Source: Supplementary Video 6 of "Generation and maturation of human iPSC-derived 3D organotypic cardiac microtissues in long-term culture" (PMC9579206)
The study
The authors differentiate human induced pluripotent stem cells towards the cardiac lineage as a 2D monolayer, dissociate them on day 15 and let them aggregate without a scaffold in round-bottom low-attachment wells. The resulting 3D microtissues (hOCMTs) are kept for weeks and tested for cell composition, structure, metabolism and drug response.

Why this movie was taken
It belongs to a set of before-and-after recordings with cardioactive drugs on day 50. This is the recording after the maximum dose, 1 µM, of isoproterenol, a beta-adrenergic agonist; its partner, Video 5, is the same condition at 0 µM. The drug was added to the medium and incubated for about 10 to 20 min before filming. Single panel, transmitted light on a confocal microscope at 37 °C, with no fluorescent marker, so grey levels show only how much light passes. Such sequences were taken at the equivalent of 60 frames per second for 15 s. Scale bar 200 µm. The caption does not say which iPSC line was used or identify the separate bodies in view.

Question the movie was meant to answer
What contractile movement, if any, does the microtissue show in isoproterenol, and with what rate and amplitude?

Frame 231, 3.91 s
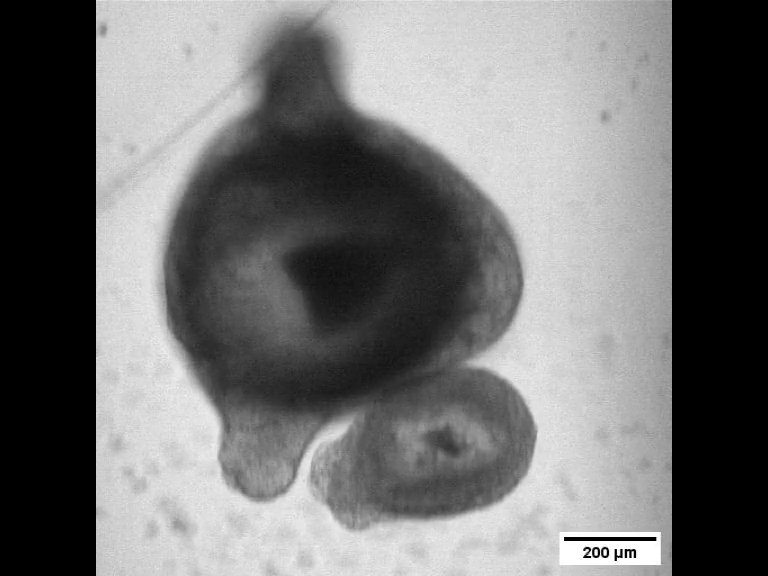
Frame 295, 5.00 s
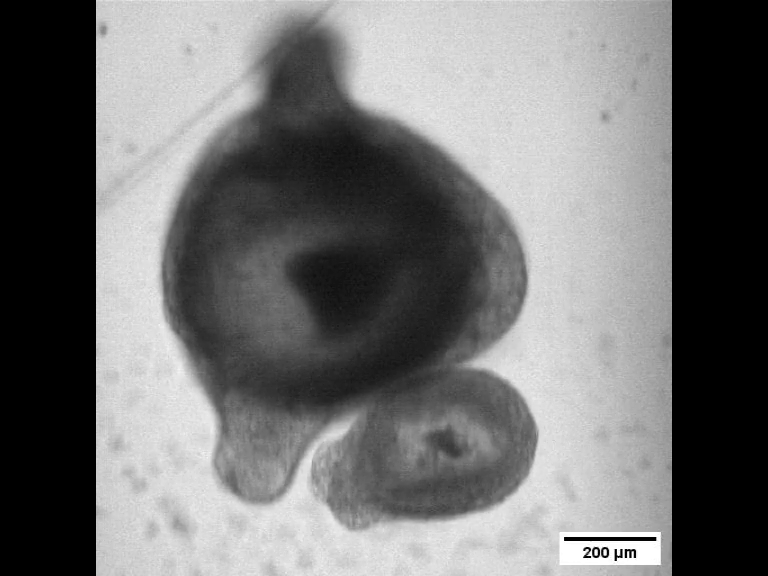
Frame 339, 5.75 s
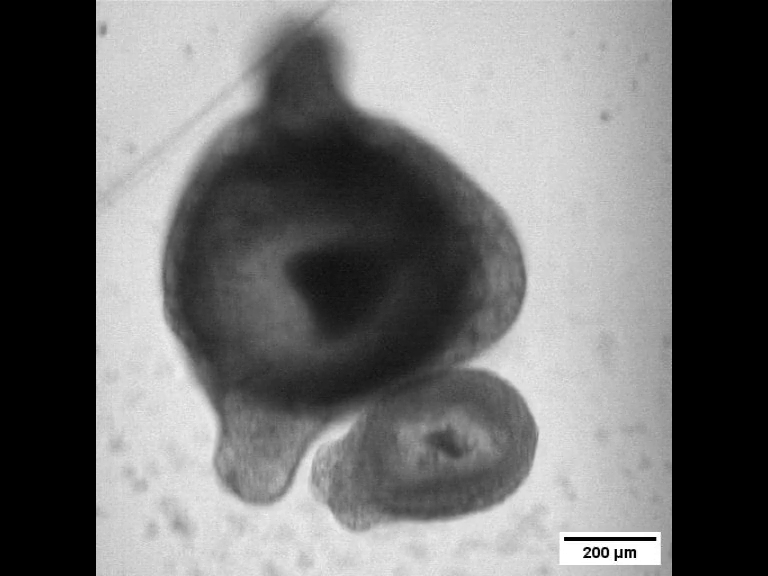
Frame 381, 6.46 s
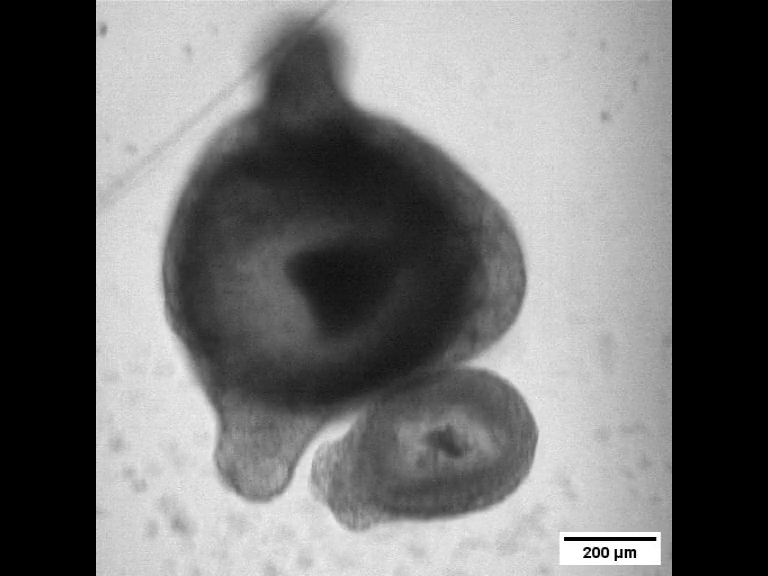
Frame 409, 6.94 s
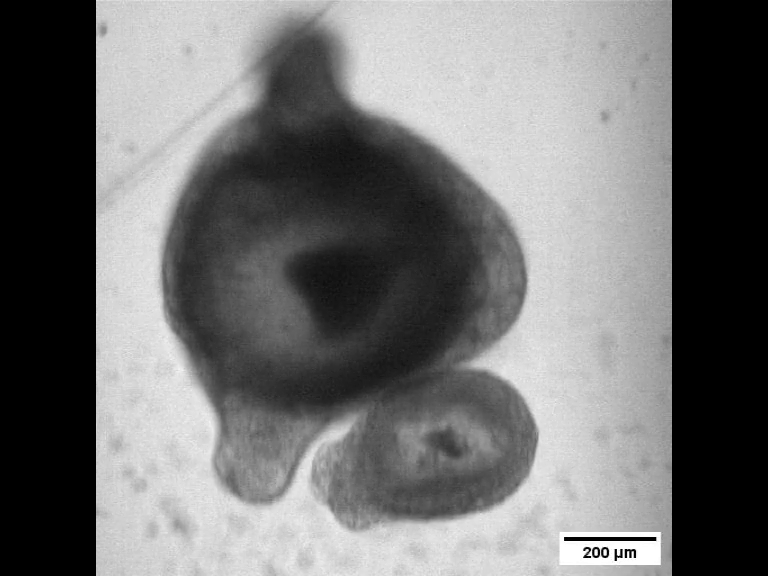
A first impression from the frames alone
The two pauses largely reset the clock, which argues against a dropped beat or a single late exit and leaves an escape focus as a testable option. Seen: two intervals of about 1.57 and 1.6 s among cycles near 1.1 s. The intervals after them are about 1.06 and 1.0 s by my reading of the kymograph (error a few hundredths of a second). If the pacemaker kept time and one impulse merely left it about 0.5 s late, the next interval should fall to about 0.6 s, which it does not. One dropped impulse should give about 2.2 s, also not seen. The clock therefore seems to restart almost fully from the late beat. Inference: diastolic depolarisation slowed for one cycle, or a second focus with its own period near 1.6 s escaped and reset the first. The similar length of the two pauses favours an escape focus slightly. This narrows the list of causes in the summary.

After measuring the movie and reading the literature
Two late heartbeats reset the tissue's clock
In one lab-grown heart tissue given an adrenaline-like drug, two of twelve beat intervals were about half a second too long and the rhythm restarted after both, yet both late beats swept the tissue in the usual order, so no second starting point is visible.

In 1 µM isoproterenol this one microtissue beat 13 times in 15 s: ten ordinary cycles of 1.105 ± 0.053 s and two long ones of 1.568 and 1.623 s. The first reader's timing was right. The cycles after the pauses lasted 1.066 and 1.007 s. One late exit from an undisturbed clock would have given about 0.6 s; one dropped beat would have made a pause near 2.2 s. In 2 of 2 pauses, therefore, the rhythm restarted nearly fully. Against full reset, those two cycles are the shortest of the ten (chance 1 in 45, post hoc).

The favoured cause fares worse. An escape focus should start elsewhere, but in 0 of 2 late beats did it: across 93 tiles both match the ordinary movement-onset map (r 0.992, rms about 3 ms) as well as ordinary beats do. A neighbouring or hidden focus remains possible. The simplest reading is the usual start site with two prolonged cycles; why they lengthened is untested, because movement does not show voltage. An overlooked option, a doubly fast pacemaker conducted 2:1 with two 3:1 lapses, is neither supported nor excluded.

Discrete pauses appear in 0 of 5 other movies opened. But untreated Video 4 is more irregular still (CV 23%), so a drug effect is not shown. The paper's Fig. 8A plots this trace, pauses included, without discussing them in the passages read. Resetting and long pauses are known in cardiac spheroids and cultures (PMC12900431, PMC9541716).

One unexpected thing emerged. Between beats the bottom-left knob jerks about half a micrometre every 0.453 s: 16 of 16 lattice points in clear view carry a jerk, and 21 of 22 peaks above 0.05 px lie on the lattice. Main beats do not visibly reset it. The body rotates slightly while debris and scale bar lack the rhythm. It is not keyframe noise, and it is absent from 4 of 4 other beating movies in which an injected pulse of that size is recovered. It may be a small protected contractile focus or an intermittent vibration of loosely held tissue; this movie cannot tell. Nor does it explain the pauses: the phase coincidence has chance 0.18, main beats show no phase preference, and later jerks in the same pauses triggered nothing.

Voltage or calcium imaging of knob and body together, for minutes, with and without drug, would settle both questions.

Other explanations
1. Escape focus elsewhere (the reader's favoured option). Its own test, a different start site, came out against it: 0 of 2 late beats differ (r 0.992, rms about 3 ms). A focus next to the first, or hidden in the opaque core or depth, cannot be excluded. About 10%.
2. Late exit from an undisturbed clock, or one dropped beat at 1.1 s: excluded in simple form by 2 of 2 intervals.
3. Fast pacemaker (about 0.54 s) conducted 2:1 with two 3:1 lapses, missed by the reader: predicts pauses of 1.5 cycles, measured 1.42 and 1.47. Lattice fit R 0.81-0.84 against a surrogate median of 0.85, so no support and no exclusion. About 15%.
4. Silent reset by a separate fast focus (see novel case): about 8%.
5. Splice, drift or codec artefact: rejected; the authors' own plot shows the same gaps.
About 12% unassigned.

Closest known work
Nearest: PMC12900431 (passages read): phase response curves of human iPSC-cardiomyocyte spheroids; early stimuli have little effect or lengthen the cycle, late stimuli shorten it, and a parasystole model is built on them. Same: iPSC spheroid, resetting of a spontaneous rhythm. Different: imposed optogenetic stimuli and voltage; here spontaneous pauses seen as movement in isoproterenol.
PMC9541716 (passages read): murine cardiomyocyte cultures with irregular intervals, long pauses and shifting propagation direction; here the onset map stays fixed.
PMC6773847 (passages read): beat rate variability in human ESC/iPSC cardiomyocytes on electrodes, with antiarrhythmics.
Not opened, abstract openings only: PMC3695077 (variable local calcium release and cycle length), PMC11666346 (isoproterenol-induced contractile alternans).
Left as new: two partially documented reset pauses with an unchanged start site in one tissue, and the separate 0.453 s jerk, for which my 10 searches found no match.

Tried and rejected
Events about 2.3 s apart in the whole-frame difference looked like the smaller body beating alone; they coincide with sharpness and scale-bar jumps, so codec keyframes. The 0.453 s jerks as codec noise: rejected (between keyframes, persist without them, coherent rotation field). Phase locking of main beats to the jerks: none. Lattice for main beats: no better than surrogates. Different start site in late beats: none. My earlier statement that all detected jerks lie on the lattice was corrected: 21 of 22 above 0.05 px.

